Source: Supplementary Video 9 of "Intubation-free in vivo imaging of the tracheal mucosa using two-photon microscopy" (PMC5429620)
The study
The authors built an imaging window that holds the surgically exposed trachea of a living, anaesthetised, spontaneously breathing mouse steady from the sides, without a tube inside it, and use two-photon microscopy to film cells in the airway lining.

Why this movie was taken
To watch an intraepithelial dendritic cell (IE-DC) in its surrounding tissue, in an unchallenged mouse with the intubation-free setup. It is a high-magnification view from the dataset of Video 8. The mouse is CD11c-EYFP x UBC-TdTomato: yellow marks dendritic cells, red the tracheal epithelium. Evans blue, injected into a vein just before imaging, shows blood vessels in cyan. Large left panel: XY view; narrow right panel: YZ side view, with the epithelium as a red band towards its left. The airway lumen is not labelled; it is presumably the dark side left of the band. White arrows, when present, mark one IE-DC in both views. Clock is hh:mm:ss, 00:00:00 to 01:37:00, 98 frames, about 1 min apart. Scale bar 50 µm.

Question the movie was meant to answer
How do the shape and extensions of an IE-DC change over time, and where do the extensions lie relative to the epithelium?

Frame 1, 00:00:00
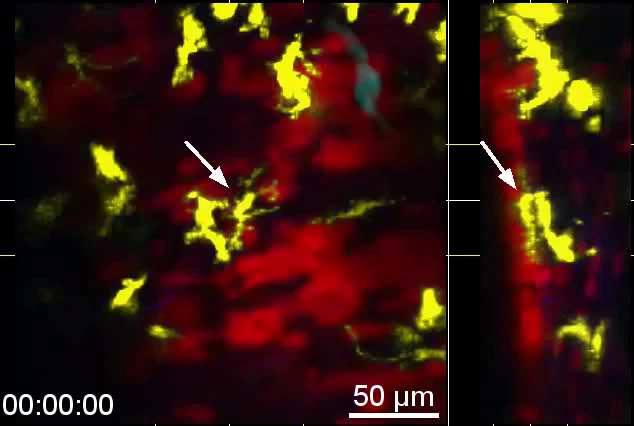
The tracheal lining is a barrier with sentinels built into it. Epithelial cells, carrying TdTomato, seal the tissue from inhaled air, while dendritic cells, reported by CD11c-EYFP, sit within and beneath them. In airways generally, these cells take up antigen and some carry it to draining lymph nodes to prime T cells; CD11c can also mark some macrophages, so branched shape and position help identify them. How far they reach is disputed: dendritic cells pass beyond tight junctions in allergic human nasal mucosa (PMC3591135), yet none sent dendrites into the lumen in explanted mouse trachea (PMC4366375). With no challenge and no tube abrading the surface, this experiment asks how one such cell reshapes its extensions at rest, and how far they reach.

At the start, the marked cell is already branched: fine processes fan out from one side of its body. Across a small EYFP-free gap lies a stouter lobe, joined by thin strands, which may be part of it or a second cell. In side view the upper limbs abut the epithelium's deep face, while a thick portion slopes into deeper tissue at the same level along the airway as the stout lobe. No process visibly crosses to the presumed lumen side, though axial blur and faint tips limit that judgement. Neighbouring EYFP cells range from compact to slender and branched. Evans blue outlines a short vessel segment without an obvious surrounding leak, consistent with uninflamed mucosa.

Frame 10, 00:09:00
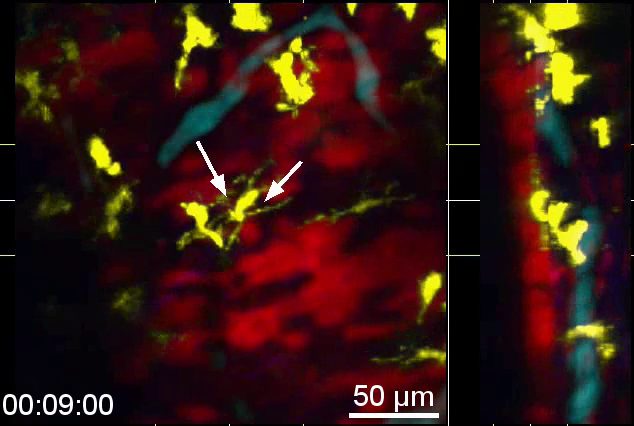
The dendritic cell stays anchored while it remodels its fine processes, as a sentinel would if it were sampling its surroundings without migrating. Over nine minutes the body and the stout lobe beside it become more distinct, joined only by thinner strands. The body's slender process running between neighbouring cells lengthens; a second arrow appears at five minutes and marks this process from about seven. In side view the loop against the epithelium opens and the deeper portion becomes lobed, still without visibly crossing to the presumed lumen. That deeper portion matches the stout lobe in level along the airway, so its changes may belong to a neighbour. Local actin assembly and retraction probably drive this.

Evans blue now fills a much longer subepithelial vessel, mostly by two to three minutes, and the lobed deep portion appears beside another vessel segment in the side view. The short segment noted earlier therefore reflected early dye filling, so it said little about leak; the fuller vessels still show no clear halo. Some segments fade later, perhaps from tissue shifting in depth. Deeper down, a compact EYFP cell appears to separate from a neighbour and shift position, more mobile than the marked cell.

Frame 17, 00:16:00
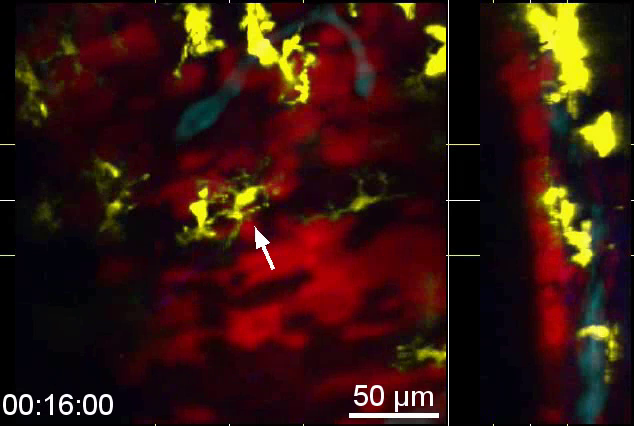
The dendritic cell keeps its place but replaces extensions, so its reach at rest comes from turnover of short arms rather than migration. The slender process marked at nine minutes persists for a few minutes, then shortens. A second process beneath it becomes the marked one, and a thin strand briefly arches toward the stout lobe around twelve minutes. By sixteen minutes short twigs fringe the marked body. Local actin growth and retraction would fit this minute-scale turnover. In side view, fine extensions run along the epithelium's deep margin, none visibly reaching the presumed lumen.

Neighbours remodel too: the slender cell beside it sprouts side branches, and two larger EYFP cells above come to touch or overlap from about fourteen minutes. A deeper EYFP cell repeatedly changes outline. The tissue has sunk about 6 to 7 µm relative to the imaged section since nine minutes, so the vessel's fading, a nearby compact cell's apparent thinning and some loss of the stout lobe may be partly drift.

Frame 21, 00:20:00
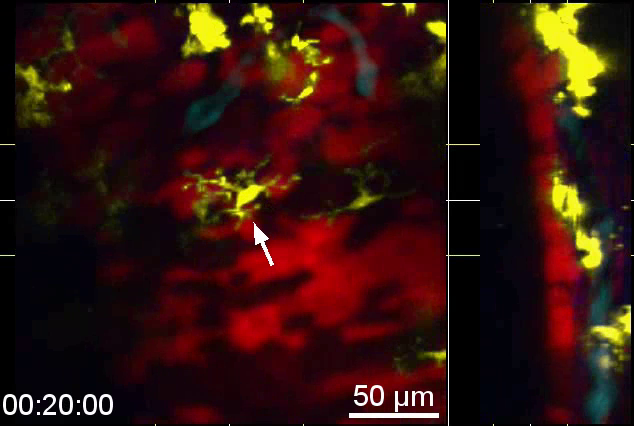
The dendritic cell now presents a broad crown of fine processes around a compact body, the form expected of a cell sampling many neighbours at once. The body stays put and thin branches spread from it among TdTomato-positive cells. The stout lobe beside it dims in place between 17 and 18 minutes and is gone by 19. It did not remodel into those branches: in side view its deep bulk persists at similar size while the tissue sinks about 6 µm, carrying it past the deep limit of the face-view section. Loss of the lobe makes the marked cell's own arbor easier to see, and actin-driven branching probably adds to it.

In side view an opened loop stays against the epithelium's deep face and the deep lobe lies beside a vessel, with the connection between them narrowing almost to nothing by 20 minutes. That fits two neighbouring cells at least as well as one. Fine tips overlap the epithelium's deep margin without visibly crossing it.

A deeper compact EYFP cell shrinks to fragments by 19 minutes and is gone by 20, probably crawling out of the section. The two larger cells that had touched no longer appear joined, but one has lost its deeper bulk from the section too, so whether they parted is unknown.

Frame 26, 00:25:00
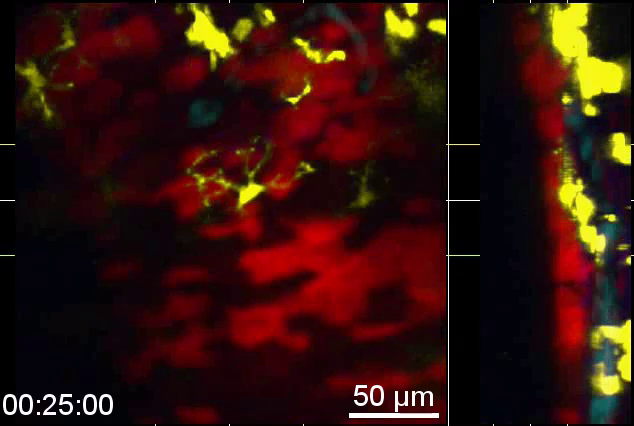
The dendritic cell holds its body still and redirects its reach into long, thin arms along the epithelium, which lets a stationary cell probe more distant neighbours. A process rises from the body by 22 minutes and becomes a curved, beaded branch roughly 30 µm long by 24 to 25 minutes, while the lower twigs on the opposite side mostly vanish between 23 and 24 minutes. The new arm probably reflects real actin-based growth. The loss is less certain: the neighbouring cell's side arms and the Evans blue vessel arch fade at the same step, as expected if the section now lies shallower in the tissue.

In side view, fine extensions run along the epithelium's deep edge without visibly reaching the presumed lumen. The narrowing link seen at 20 minutes looks thicker again by 21. The deep lobe, now beyond the face-view section, still lies there toward the vessel. Because the side view adds up about 75 µm of tissue, this apparent continuity cannot show that one cell spans from epithelium to vessel.

Deeper still, an EYFP cell enters the side section from about 23 minutes and enlarges. Since the tissue is drifting the other way, it probably crawled in.

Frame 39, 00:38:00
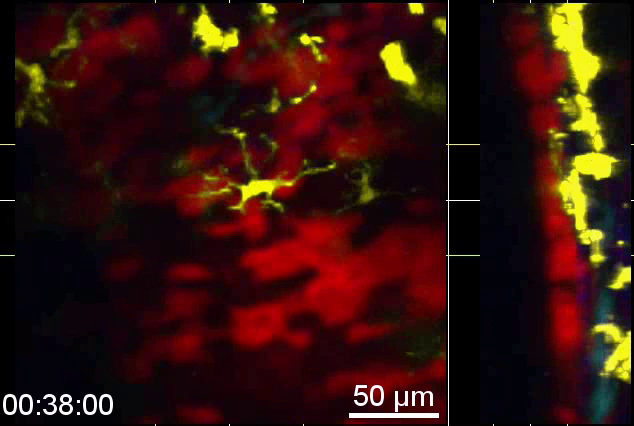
The dendritic cell remains a fixed post while more mobile EYFP cells move around it, so the resting mucosa combines stationary sampling with local traffic. Its body stays within about 6 µm of its place as the arms turn over. The upper arm closes into a loop by 32 minutes and opens again by 38. A side arm toward the slender neighbour shortens around 28 to 31 minutes, then extends again from about 32 to 34, and by 38 short twigs fringe the broadened body. Actin-driven growth probably contributes, but the neighbour fades and returns over the same minutes, so a depth shift may exaggerate the change.

In side view a deeper EYFP cell moves toward the epithelium, mostly between 29 and 32 minutes, then stays at the marked cell's level along the airway. It is still too deep for the face view, and the side view adds up about 75 µm of tissue, so how close the two cells really are is unknown. Another stretches from the cluster above along the epithelium's deep side. The marked cell's fine extensions still lie along the epithelium's deep margin without visibly crossing it. The deep lobe below, probably a separate cell, becomes thin and patchy.

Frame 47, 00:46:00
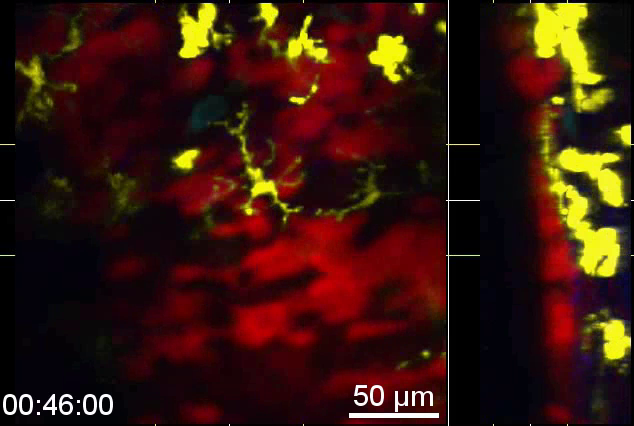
The dendritic cell swaps sideways reach for a longer arm along the epithelium, so the body stays in place while the area it probes shifts. From about 42 minutes its upper arm lengthens, reaching roughly 40 µm by 46, while the side arm toward the slender neighbour disappears by 45. In side view the same arm becomes a nearly continuous beaded line overlapping the deep margin of the TdTomato band, running along it rather than visibly crossing to the presumed lumen. Agreement between the views favours real growth, probably actin-driven. A lower process and the neighbour's new branch now point toward each other, with a gap still visible.

Deeper EYFP cells keep moving. The cell that had stretched from the cluster above rounds up and moves deeper. The one at the marked cell's level sends a limb roughly 9 µm further toward the epithelium by 46, and its end enters the face view as a compact spot about 30 µm to the side of the marked arm. It is therefore a neighbour of the arm, not in contact with it. The large mass below the marked cell grows as further EYFP cells arrive, joining the deep lobe there. Faint branched cells also appear nearby, though a depth shift may contribute.

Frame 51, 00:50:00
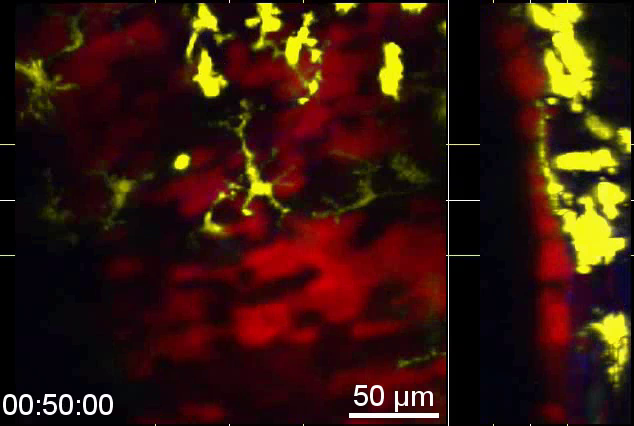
The dendritic cell keeps its body and long upper arm in place, so the arm extended by 46 minutes is now a maintained probe rather than a brief protrusion. In side view it thins into a beaded line along the epithelium's deep margin, still not visibly crossing to the presumed lumen. A curved branch brightens on the opposite side from about 47 minutes and nearly joins the body by 50. It lies where the stout lobe was lost near 18 minutes, and the tissue has been rising back through the section, so it is probably that deeper cell returning to view rather than new growth. A neighbouring branched cell brightens too. The slender neighbour's process stays close, but no stable contact is clear.

Deeper cells move faster. Part of the deep cell whose limb points at the epithelium separates from it by 47 minutes, so these were probably two overlapping or touching cells. EYFP cells crowd into the mass beneath the marked cell while its apparent link to that mass thins, so most of the mass belongs to others. Above, part of a cluster advances roughly 20 µm in four minutes, consistent with crawling, since the marked body hardly moves.

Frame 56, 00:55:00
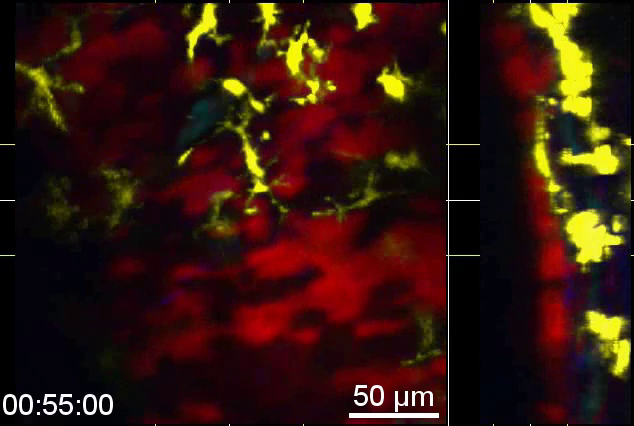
The dendritic cell shifts its bulk from the body into the upper arm, so that arm now holds much of the cell rather than acting only as a thin probe. By 55 minutes the arm is thicker while the old body is thinner, and the side view shows the same swelling along the epithelium's deep margin. Cytoplasm probably flows along the arm, perhaps as a prelude to relocation. The tip has not visibly advanced or reached the presumed lumen. The opposite curved branch now looks detached and blurred, so it probably belongs to another cell.

Around it, EYFP cells still crawl. One leaves the cluster above by 52 minutes and reaches the arm's tip by 55, but the side view puts it slightly deeper, so contact is unproven. A deep cell rounds up, then keeps a thin process pointing at the epithelium; its end shows in face view beside the vessel, about 35 µm to the side of the marked arm. The mass beneath the marked cell now stands clear of it, which supports a separate deeper neighbour.

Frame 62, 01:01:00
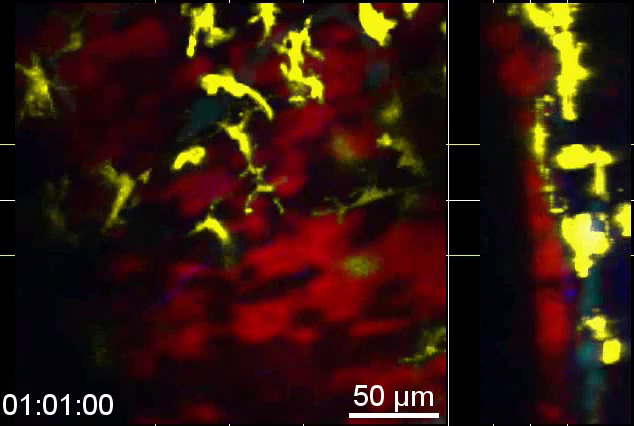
The dendritic cell draws its bulk further up the arm and splits its outer end into fine twigs, so it seems to redistribute itself along an existing track while staying along the epithelium's deep side. The arm is thick through 57 minutes, when a brief crown of processes fans from its tip. By 61 minutes the bulk lies near that end and the old body is a thin branching strand, yet the tip has barely advanced. One faint beaded twig runs from that end beside the vessel toward a compact EYFP cell. Cytoplasmic flow still fits, and no process visibly crosses to the presumed lumen.

Neighbours change faster. The cell at the arm's tip stretches from 58 minutes into a curve about 40 µm long, consistent with crawling. The deep cell's thin process thickens into a blunt limb. It looks near the marked cell in side view, but face view shows its end as the compact cell by the vessel, about 30 µm to the side.

Evans blue brightens abruptly in vessels in both views at 58 minutes, then fades without a visible leak. Because a pure depth shift should not brighten the side view, more dye or blood probably reached these vessels; earlier vessel fading may likewise partly reflect dye dilution or weaker flow.

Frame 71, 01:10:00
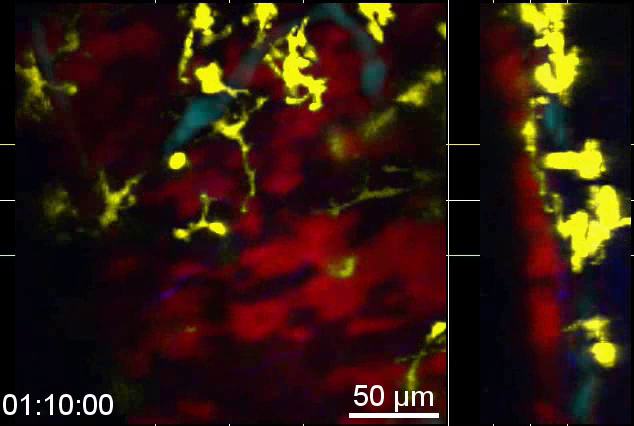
The dendritic cell now looks like one that has slowly relocated its body, rather than one only extending arms from a fixed post as described at 38 minutes. Its thickest part stays roughly 35 µm from the old site and shrinks into a compact hub by 70 minutes, with fresh branches forking beyond it and a thin, beaded tail behind that has lost most of its twigs. Contractile forces probably move the bulk along the earlier arm. The side view keeps hub and tail along the epithelium's deep side, without a visible crossing toward the presumed lumen.

The neighbour at its leading end folds into an open loop by 66 minutes, seems to touch it, then rounds up by 70, leaving only a thin process nearby. Below, a three-armed EYFP cell is now clear at the site where the stout lobe lay early in the movie. It matches the shallow part of the deep mass in side view, so that lobe was probably a separate cell, hidden while the section lay shallower.

Deep EYFP cells around a vessel spread apart, and one sends a process toward the tail. The vessel arch strengthens late, in the side view as well as the face view, so dye content or flow probably contributes along with a slightly deeper section.

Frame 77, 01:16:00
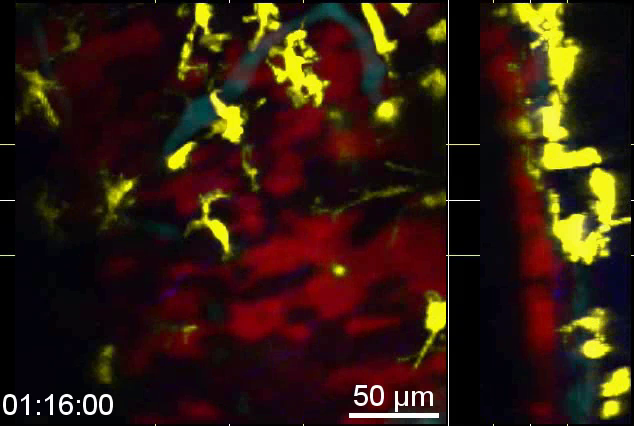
The marked dendritic cell stays along the epithelium's deep margin while a faster EYFP neighbour crawls beneath it, so mobile and slow cells share one site in separate layers. The rounded neighbour at its leading end stretches from about 73 minutes and moves roughly 25 µm, covering the hub in face view by 76. The bright mass there is therefore mainly the visitor, not the marked cell thickening again. Side view shows its limb descending on the deep side of the hub, which remains as a dimmer spot in the TdTomato band. They come very close, but contact or exchange is unproven.

The marked cell's tail looks shorter and breaks into faint beads. Partial retraction would fit, but the visitor covers its upper part and a clearer vessel arch may mean a slightly deeper section. No process visibly reaches the presumed lumen.

The three-armed cell gathers its bulk into one curved limb by 74 to 76 minutes, as a cell polarising to crawl might. The compact cell beside the vessel, the shallow end of a cell that extends deep in side view, elongates toward the hub, and further EYFP cells enter the deep tissue.

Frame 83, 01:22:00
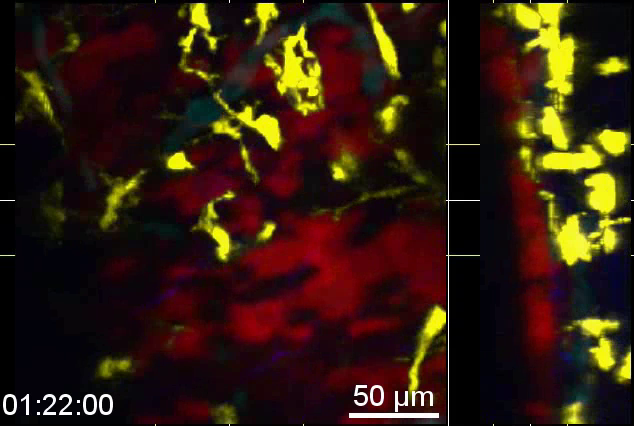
The marked dendritic cell still holds its place along the epithelium's deep margin while its faster EYFP neighbour crosses over it in face view. Between 76 and 82 minutes the neighbour spreads limbs and carries its bulk roughly 15 µm sideways, leaving a cross of fine processes around the hub. Protrusion followed by contraction of the body would explain this. The tail becomes a continuous thin strand again from 77 to 78 minutes, so the retraction I suggested earlier was premature. In side view the marked cell persists as a dimmer, beaded line in the TdTomato band, without visibly reaching the presumed lumen. By 82 minutes a long strand runs from the hub toward the cluster above, but whose it is remains unclear. A fainter beaded strand also leaves the hub beside the vessel, toward the compact cell there.

Deeper EYFP cells form a loop in side view from 77 minutes, with Evans blue briefly visible inside at 79, probably perivascular cells. One rounds up and separates by 82 while another enters from below, so their joining was brief contact or overlap.

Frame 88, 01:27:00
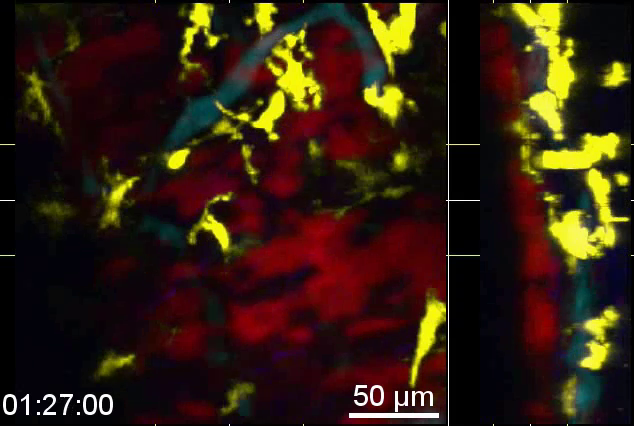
The faster EYFP neighbour stops advancing over the marked dendritic cell and instead keeps replacing its limbs, as a motile cell does when it pauses and probes for a direction. Its bulk becomes lobed at 83 minutes, curls by 84, forks by 86, and by 87 is one thick limb pointing at the large perforated cell above, almost touching it. Shifting sites of actin growth would explain this.

The marked cell's hub and beaded tail stay along the epithelium's deep margin, with none visibly reaching the presumed lumen. A thin beaded process, roughly 20 µm long, now runs steadily from the hub beside the vessel and by 87 minutes seems to meet the compact cell there, though overlap cannot be told from contact. The tail's link to the hub thins from about 85 minutes. The long strand toward the upper cluster is largely gone by 83, so it was not a lasting bridge. The three-armed cell regains its arms without moving away, so its polarisation at 76 minutes did not lead to crawling.

An EYFP cell brightens against the vessel's end by 87, and deeper cells elongate and merge in outline. Evans blue strengthens unevenly in both views without a visible leak.

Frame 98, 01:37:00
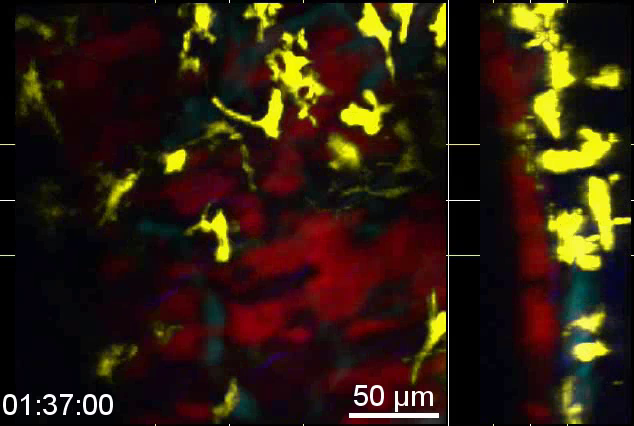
The marked dendritic cell ends the recording as a thin branched hub with a beaded tail along the epithelium's deep margin. The tail looks thicker at 89 to 90 minutes, then thinner and longer from 94, so it persists rather than retracting. The thin process beside the vessel also persists to the end and still seems to meet the compact cell there, the longest-lasting approach of the late movie, though contact is unproven. Side view still shows faint beads overlapping the TdTomato band, none visibly reaching the presumed lumen. Over the whole movie, extensions turned over within minutes and the bulk shifted slowly, though overlap makes late identity less certain.

The faster EYFP neighbour stays put. Its bulk alternates between an upper limb and a lower lobe while one curved process persists, so competing protrusions probably cancel. Its approach to the large perforated cell produces no lasting junction.

The cell at the vessel's end moves its bulk about 12 µm away and becomes lobed, but a limb still points back to the vessel at 92, 95 and 97 minutes, so it has not clearly let go. Below it, another EYFP cell appears from 92 minutes, probably rising into the section. From 94 minutes the vessel arch dims while a lower segment brightens. The epithelium keeps its depth, so uneven dye filling or flow is more likely than drift.

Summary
The resting tracheal lining pairs an epithelial barrier with CD11c-EYFP cells, some holding position and others moving beneath it. The marked dendritic cell began as a branched body at the epithelium's deep face, next to a stouter, deeper lobe that was probably another cell (00:00). It showed turnover of short processes (to 00:16) and a fine crown around a compact body (00:20 to 00:25). It extended an arm of about 40 µm by 00:46 and kept it at 00:50. Between 00:55 and 01:10 its bulk moved roughly 35 µm along that arm, leaving a beaded tail that persisted to 01:37. Actin growth and contractility probably drive these changes, although neither was labelled.

Deeper EYFP cells crawled, rounded and gathered near vessels. One crossed beneath the hub from about 01:13 to 01:22, then paused. Most approaches were brief, but a thin process from the hub toward a compact vessel-side cell lasted from about 01:22 to the end; contact and antigen transfer were not shown. Evans blue fluctuated in the vessels without obvious leak, unlike the spreading stain in the intubated control movie. The tissue sank about 20 µm by 00:28 and then slowly returned, so whole deeper cells left and re-entered the face view.

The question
The movie answers partly. The cell's short extensions change within one to several minutes, while longer arms last tens of minutes: 00:25 shows a branched arbor, 00:50 one dominant long arm, and 01:16 to 01:37 a thin tail. In side view at 00:25 and 00:50, fine extensions run along the epithelium's deep margin, mostly within several micrometres of its deep edge. None visibly reaches the presumed lumen. The authors' legend places them in the plane of the basement membrane, without penetrating the epithelium, which fits. However, the lumen and basement membrane are unlabelled, the side view adds up about 75 µm of tissue, and axial blur or faint tips could hide a short crossing. After about 01:10 overlapping neighbours make the cell's identity uncertain. Apparent extensions toward deeper tissue belong mainly to the deep lobe and later arrivals.

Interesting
1. The starting "cell" is probably two. The stout lobe at 00:00 disappeared from the face view by 00:19 while its bulk persisted in the side view, beyond the section's deep limit. A curved branch returned there from 00:47, and by 01:10 a three-armed cell occupied the site, apart from the marked cell. It may be a subepithelial partner beneath an epithelial cell. Confidence: high that the lobe left the section rather than remodelled, moderate that it is a separate cell, since thin early strands joined the two. Test: drift-correct the full stack, or label cells sparsely in several colours.

2. The bulk apparently follows a previously laid arm (00:55 to 01:10), which could mean that probing guides relocation. Both views show the shift and the tissue's depth changed only a few micrometres then, so drift is an unlikely cause. Confidence: moderate for the relocation, low for guidance. Test: add nuclear and membrane labels, then inhibit myosin II.

3. Branched cells, including the slender neighbour, stay put or shift slowly, while compact deeper cells move 20 to 25 µm in about four minutes. This matches reports that intraepithelial airway dendritic cells are sessile and amoeboid subepithelial ones motile (PMC7053491), although macrophages or recent arrivals are possible too. Confidence: high for the mobility difference, low for identity. Test: track cells in three dimensions against a basement-membrane reference, then stain the same tissue for CD103, CD11b, CD64 and MHC II.

